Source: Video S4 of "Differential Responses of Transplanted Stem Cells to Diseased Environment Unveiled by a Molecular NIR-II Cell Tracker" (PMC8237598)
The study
The authors make CelTrac1000, a fluorescent cell label (the dye CH-4T carried by human serum albumin with a Tat peptide) that emits in the second near-infrared window (NIR-II, 1,000-1,700 nm), and use it to follow transplanted stem cells in living healthy and diseased mice.

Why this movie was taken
It is part of the real-time imaging of the circulation in healthy mice. Mouse mesenchymal stem cells (MSCs) labelled with CelTrac1000 were injected into the tail vein (1 million cells in the Results, 2 million in the Methods). The anaesthetised C57BL/6 mouse lay on its back and the camera was focused on the heart, imaged from outside the body. Single panel: 808 nm excitation, 1,000 nm long-pass filter, 50 ms exposure, 11 frames per second. The signal comes from the labelled MSCs; the black-red-yellow colour is presumably a false-colour intensity scale. No clock or scale bar is visible in the frames supplied; some file frames are repeats.

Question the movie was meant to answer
How does the NIR-II signal in the heart region behave over time, in outline, area, position and brightness?

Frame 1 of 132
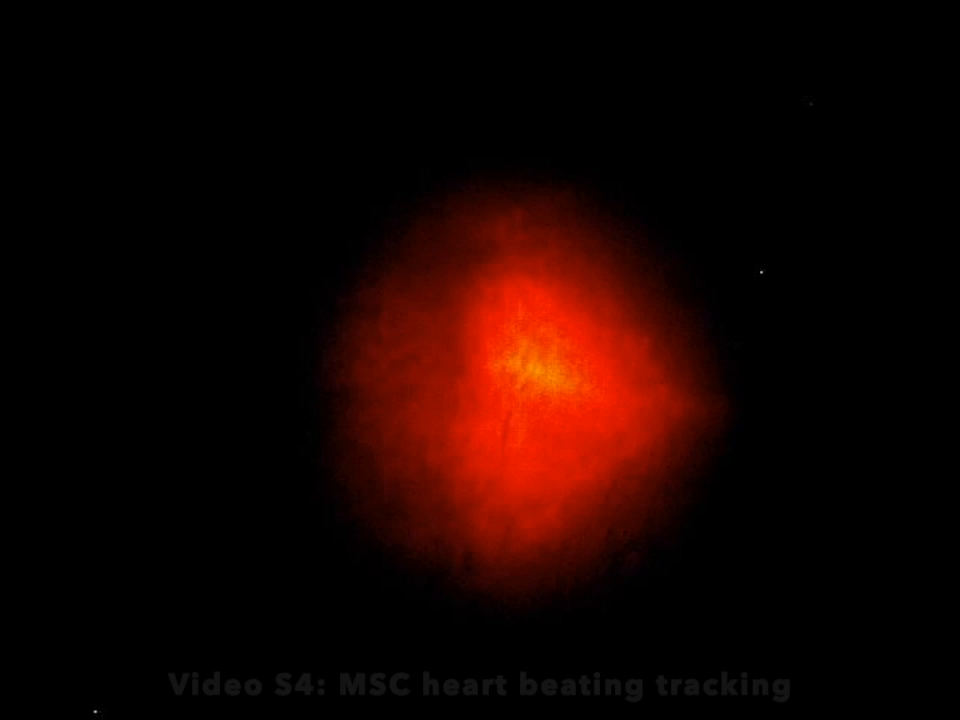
The labelled MSCs are already in the chest at the first frame, so the movie starts after their delivery to the thorax. From the tail vein, cells travel up the vena cava into the right atrium, and the right ventricle pumps them into the pulmonary arteries. In other work, about 50–80% of intravenously injected MSCs then lodge in the lung, because they are larger than its capillaries (PMC8322774); only those that pass through reach the left heart and the body.

CelTrac1000 reports where the label is, pooled over many cells. Its signal forms a bright core inside a broad wedge, with a dimmer halo, and no single cells or chamber walls are resolved, as expected for light scattered by muscle, ribs and skin. The core probably marks the most label, or label closest to the surface, in the heart or great vessels; cells held in the adjacent lung could contribute to both core and halo.

The movie tests whether this pool moves and changes with the beat. Breathing would also shift it, more slowly. A mouse heart under isoflurane typically beats about 7–10 times per second (PMC6154312), so 11 frames per second would sample each beat only once or twice and may misstate its rate. One frame cannot reveal the cardiac phase or whether the cells are flowing or lodged.

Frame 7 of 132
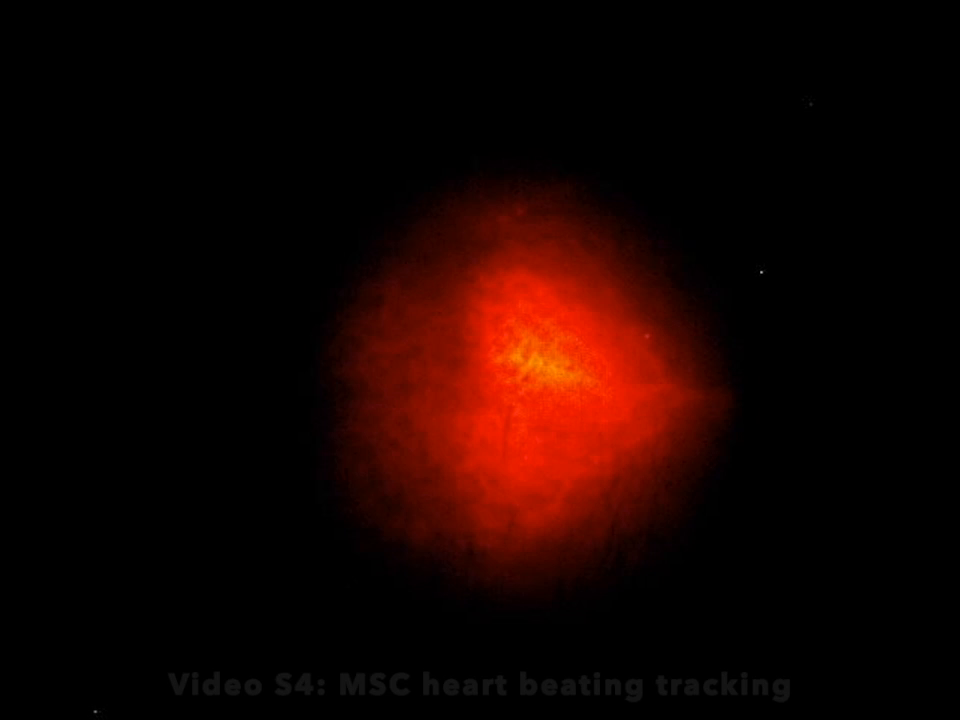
The chest is settling as the movie opens, probably at the tail end of a breath that began before the first frame. Between frames 1 and 4 the dark surface line, the flank spot, the fine texture of the core and the wedge's narrow end all shift together by a similar small amount, with the line and spot moving toward the spot's side of the chest. A lesser shift follows by frame 7.

The labelled pool tightens as this happens. The core narrows slightly, the wedge's tapered end becomes more sharply drawn and reaches a little farther out, and the displayed signal falls by about 2%. The flank spot, soft at first, becomes a sharp point, as expected if the skin slows or comes back into focus; compression may add to the softness of the opening frame.

Because skin and core shift together, the whole chest is probably moving, so a change in the heart wall alone is not needed. A last phase of expiration fits this, but with only the end of the movement in view a heartbeat cannot be excluded. No cells need to arrive or leave to explain so small a change.

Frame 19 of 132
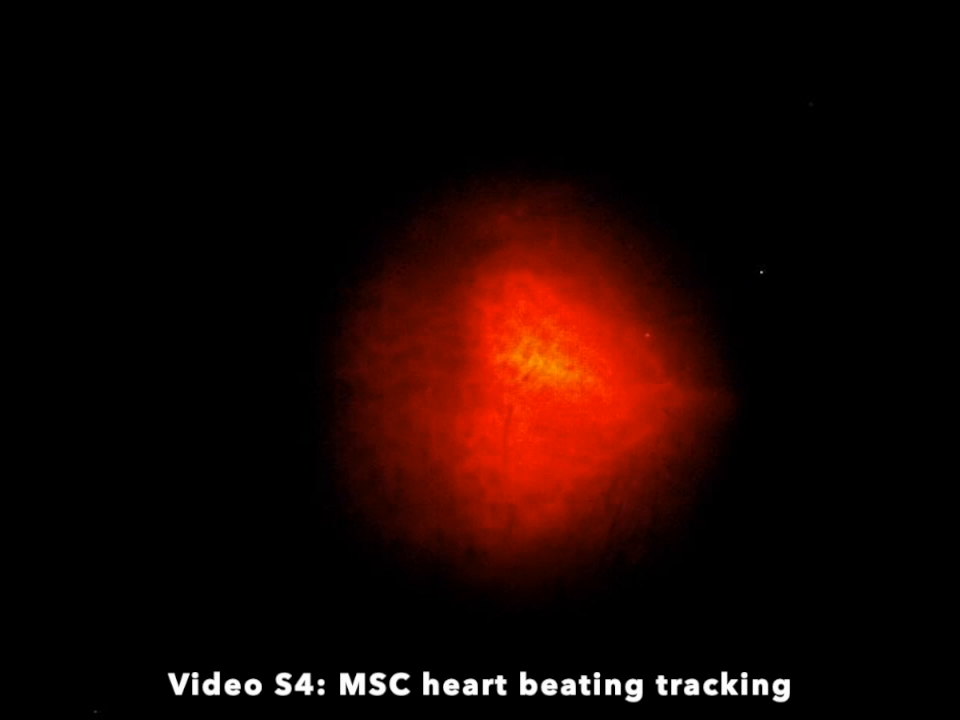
The labelled MSC pool holds its place and overall shape, and no contraction or relaxation can be read over this interval. The core stays in the same part of the wedge, the wedge keeps its narrow end, and the surface line and flank spot are now still, so the settling of the chest has ended. Displayed signal and core size vary only slightly from exposure to exposure, without a consistent direction or a repeating cycle.

This steadiness gives no sign of a large new wave of cells arriving or of the pool emptying. It would fit label lodged in the lung, or label spread through blood that is replaced as fast as it leaves; the frames cannot separate these. The picture is renewed only every third file frame, so the interval holds four new exposures, about 0.4 seconds at 11 per second, or some three or four heartbeats at rates usual under anaesthesia. The beating wall probably moves too little, beneath scattering tissue, to displace the pooled signal visibly here, and one sample per beat could also miss it.

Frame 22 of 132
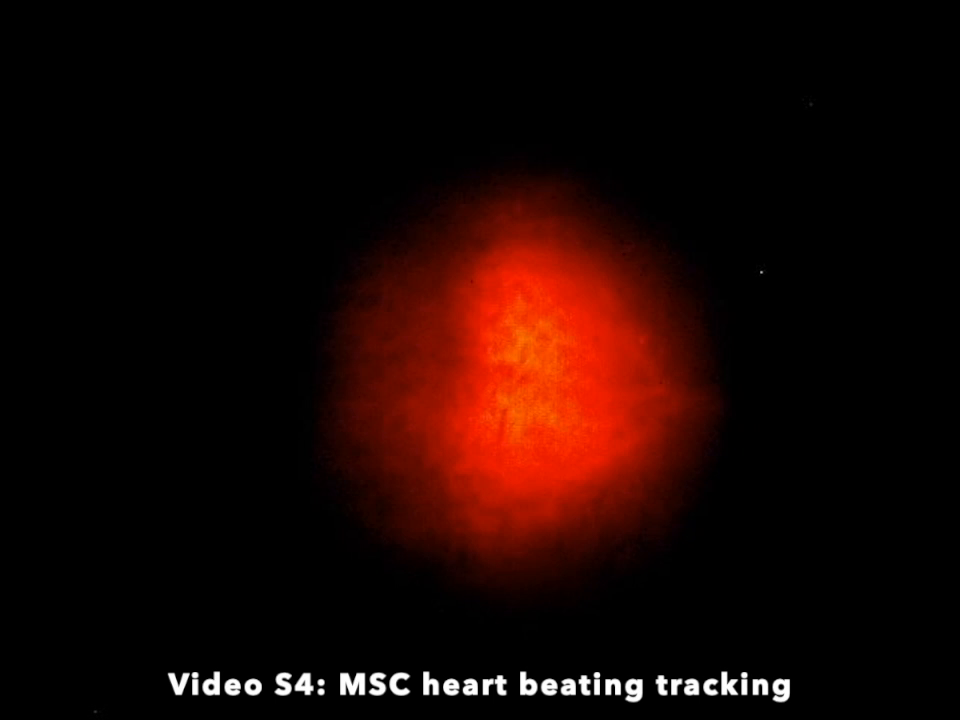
The labelled MSC pool now changes shape abruptly, the largest movement so far. The tissue is unchanged through frame 21; by frame 22 the compact oblique core has become a longer, two-part band reaching past the dark surface line. Its peak is dimmer, but its bright area is at least a third larger and the displayed signal of the whole field rises by about 7%. Existing label has therefore probably been redistributed or brought nearer the surface, with no need for new cells. The wedge widens on the side farthest from the dark line, and its narrow end draws back.

Surface marks move too: the dark line and the flank spot both shift slightly away from the wedge's narrow end, and the spot also moves inward and blurs. The change in the core is far greater, so the chest wall moves a little while deeper tissue rearranges more. A breath fits well, since anaesthetised mice often take brief, snatched breaths of about 0.2 seconds separated by pauses (PMC6154312), and the lungs and diaphragm would displace the heart and any lung-held cells. A heartbeat could contribute, but one change cannot establish its phase. The earlier steadiness thus did not mean that the pool was fixed in place.

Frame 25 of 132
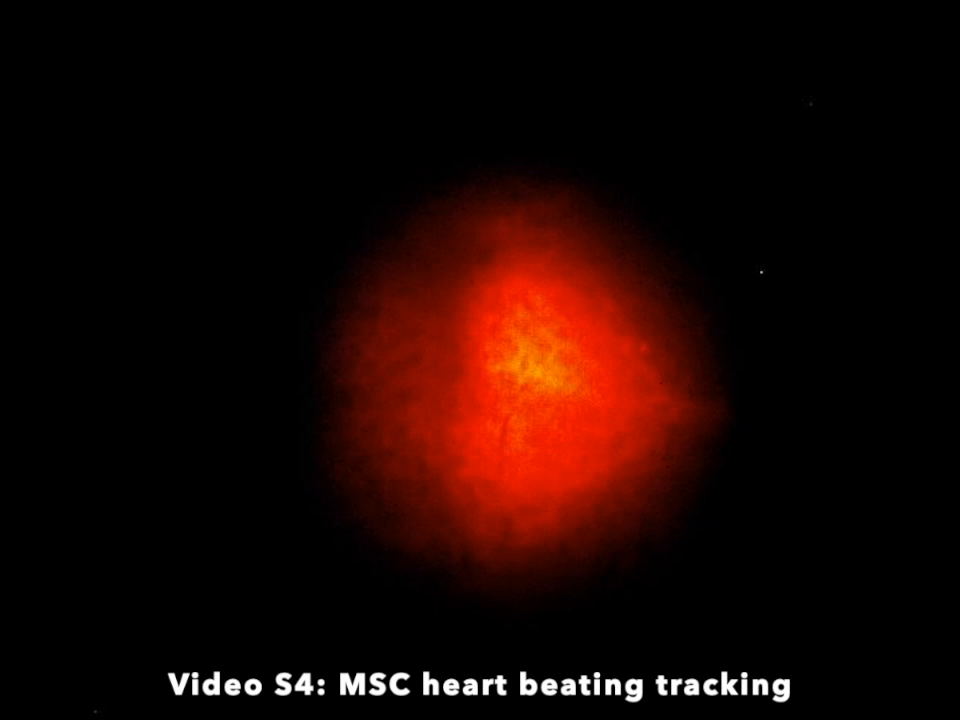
The chest is still displaced, and the skin now reaches farther from rest than before, so this breath has not ended. The stretched state holds through frame 24; by frame 25 the two-part band has merged into one broad core. Its peak is now brighter than in the resting frames, its bright area is still well above the resting size, and the displayed signal of the whole field remains about 8% above rest. The wedge end farthest from the dark line has drawn partway in, while the narrow end has only begun to return.

The surface line and flank spot have shifted onward, toward the side of the chest away from the spot, and lie well over half as far again from rest as at frame 22. The pool therefore changes shape first and the skin follows. This order would fit deep structures, such as lung, diaphragm and heart, leading the movement and dragging the chest wall and skin after them, so that frame 25 probably catches the turn from inspiration to expiration. The bright peak probably means that label has gathered or lies nearer the surface; delivery of cells would not explain so quick an exchange between area and peak. A heartbeat may be superimposed.

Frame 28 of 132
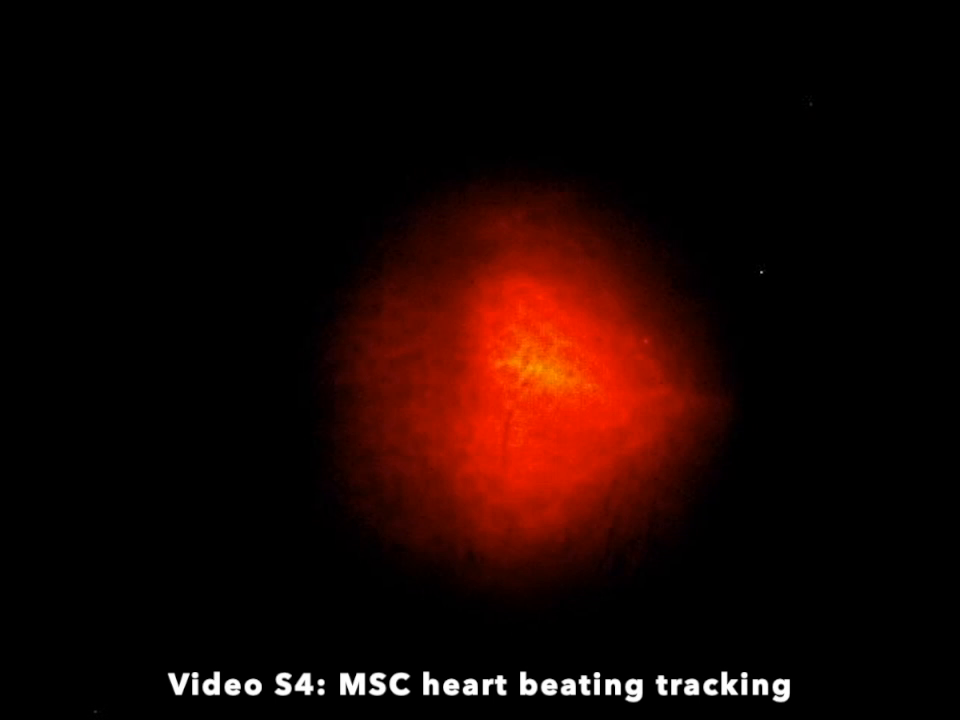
The chest now recoils, and the labelled MSC pool returns most of the way to its resting form. The broad core holds through frame 27; by frame 28 it is a thin oblique band again, its side farthest from the dark surface line having dimmed, and its peak brightness, bright area and total displayed signal are all back near their resting levels. The wedge draws in on that same side and its narrow end is again sharply tapered.

The surface line and flank spot reverse direction and shift toward the dimming side, but are still about halfway from their resting places, while the brightest ridge of the core does not follow them that way. Skin and deeper tissue are therefore moving relative to each other, so this is more than whole-body drift. Passive expiration, with lung and diaphragm relaxing around the heart and the skin lagging behind, probably explains it. The fall in brightness needs no loss of cells: it undoes the rise seen during the excursion. A heartbeat cannot be singled out.

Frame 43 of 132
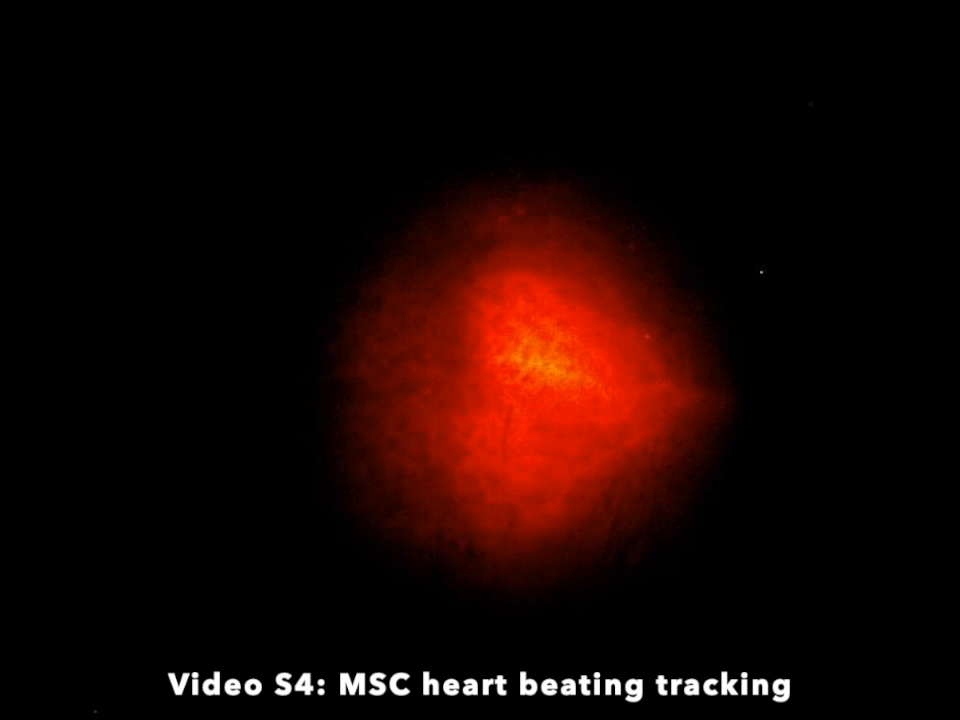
The chest has returned to a quiet phase, and the labelled MSC pool stays close to its resting shape. The oblique core keeps its length, orientation and approximate brightness, and the wedge keeps its tapered end. The surface line, flank spot and core make only a small further shift, all the same way, which is nearly complete by about frame 38. Skin and deeper tissue now seem to move together, so this is probably the last slow settling of the chest after the excursion, unlike the relative movement seen at frame 28.

A brief excursion between two quiet periods fits the breath-and-pause pattern of an anaesthetised mouse better than continuous beating, although a second excursion is needed to show that it recurs. The core does not widen and narrow repeatedly, so no heartbeat can be read; sparse sampling and scattering could conceal it. The pool's return to nearly its earlier form also argues against a large net gain or loss of label during the excursion.

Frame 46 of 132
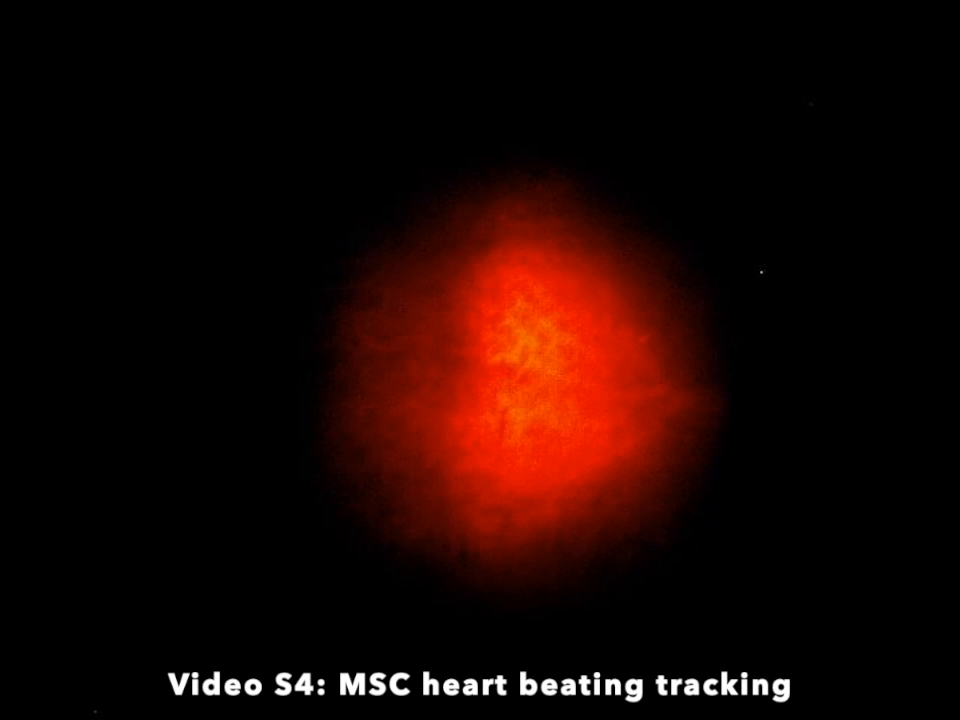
The chest makes a second excursion, much like the first, so the movement recurs. The labelled MSC pool is still at rest in frame 45; by frame 46 its compact oblique core has again become a longer, two-part band running alongside the dark surface line, with a dimmer peak but a larger bright area. The wedge's narrow end draws back and the flank spot shifts slightly inward and blurs, as if the skin were moving during the exposure or lifting out of focus.

The same stretched shape returning after a long pause strengthens the case for breathing: inspiration probably displaces the heart and lungs and brings label in the second part of the band nearer the surface. A fresh bolus of cells would be unlikely to recreate this pattern. Each camera exposure fills three file frames, so the two onsets, 24 file frames apart, are 8 exposures or about 0.7 seconds apart at 11 per second. That is roughly 80 cycles per minute, plausible for breathing under anaesthesia but far too slow for single heartbeats. Aliasing of the beat by sparse sampling is still possible, though the long pause makes it less likely.

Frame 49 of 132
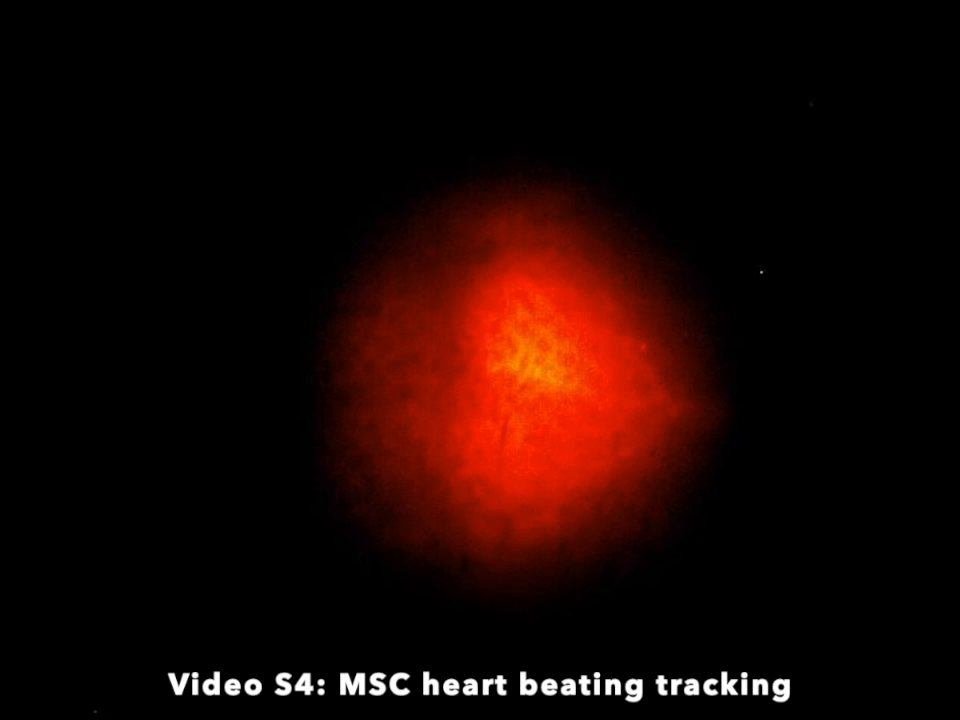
The chest is at the height of its second excursion, repeating what it did three file frames after the first onset. The stretched, two-part band holds through frame 48; by frame 49 it has merged into one broad oblique core whose peak is brighter than at rest, while the part beside the dark surface line has dimmed. The bright area and the displayed signal of the whole field are still well above rest. The wedge end farthest from that line draws partway in and its narrow end tapers a little.

The flank spot sharpens somewhat, but it and the surface line shift farther from their resting places, again toward the side of the chest away from the spot. The pool has therefore begun to regather before the skin turns back. This same order in both excursions fits a breath in which lung and diaphragm lead and the chest wall and skin follow, with the turn from inspiration to expiration falling about here. The brighter peak probably reflects label regathering or lying nearer the surface, with no need for cells to arrive. An individual heartbeat still cannot be separated.

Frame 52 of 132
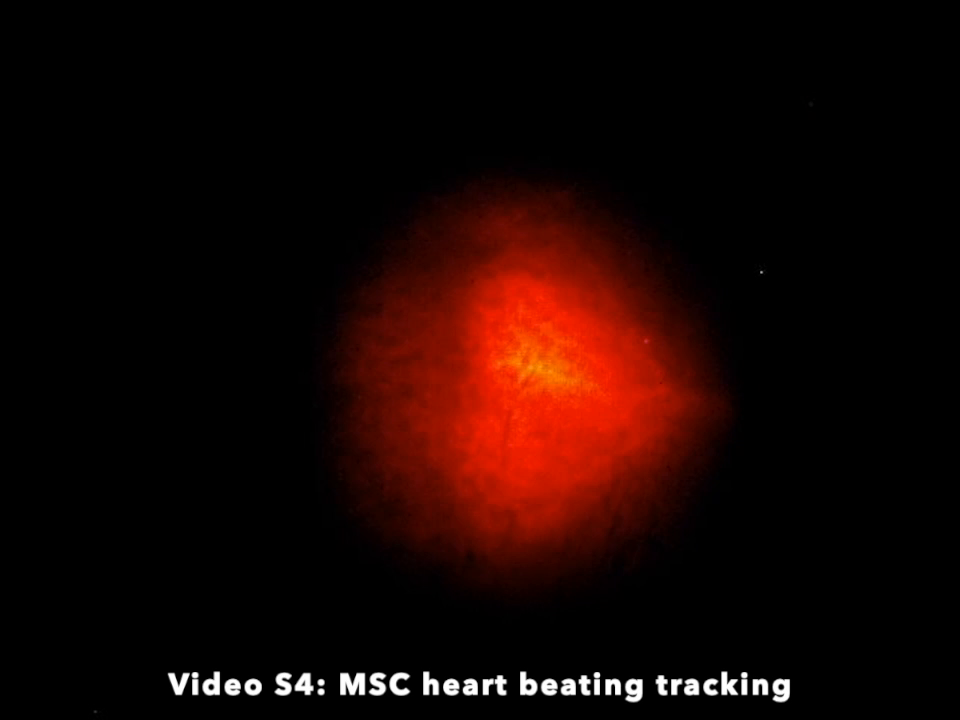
The chest now recoils from its second excursion, as it did at the same stage of the first. The labelled MSC pool is unchanged through frame 51; by frame 52 its core has thinned to an oblique band as the side farthest from the dark surface line dims, the wedge tapers more sharply, and peak and total brightness are back near rest. The surface line and flank spot reverse and shift toward the dimming side, about halfway home, while the brightest ridge does not follow that way, so skin again slides over deeper tissue. Expiration, with lung and heart settling under the chest wall, probably explains both. The label need not have left.

Both excursions have now run through the same three steps, one exposure apart: the core opens, then it regathers while the skin moves farthest, then both recoil. The main swing is over in about three exposures, or 0.3 seconds, and a much longer pause separates the two. A heart beating several times per second would leave no such pause, unless sparse sampling were hiding beats.

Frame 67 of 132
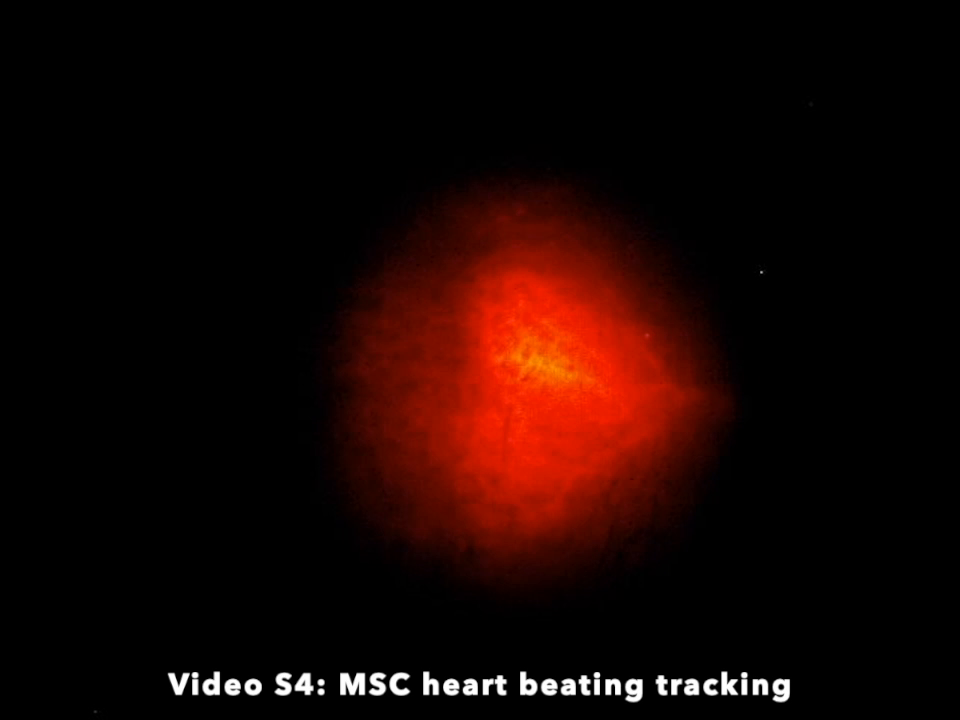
The chest settles into its second pause, and the labelled MSC pool stays close to its resting shape. The oblique core keeps its length, orientation and approximate brightness, and the wedge stays tapered. The flank spot, surface line and core make one more small shift together, mostly by frame 55 and complete by about frame 59, then hold still through frame 67. The same late shift followed the first excursion, so skin and deeper tissue probably reach their end-expiratory position together.

Two excursions have now ended in nearly the same form, which argues against substantial net delivery or loss of label with each one. This interval holds five new exposures, roughly half a second, long enough for three or four typical heartbeats, yet the core shows no repeated widening or narrowing. The beat is therefore too small, too blurred by scattering or too sparsely sampled to read here. If the breathing rhythm is regular, a third excursion should begin near frame 70.

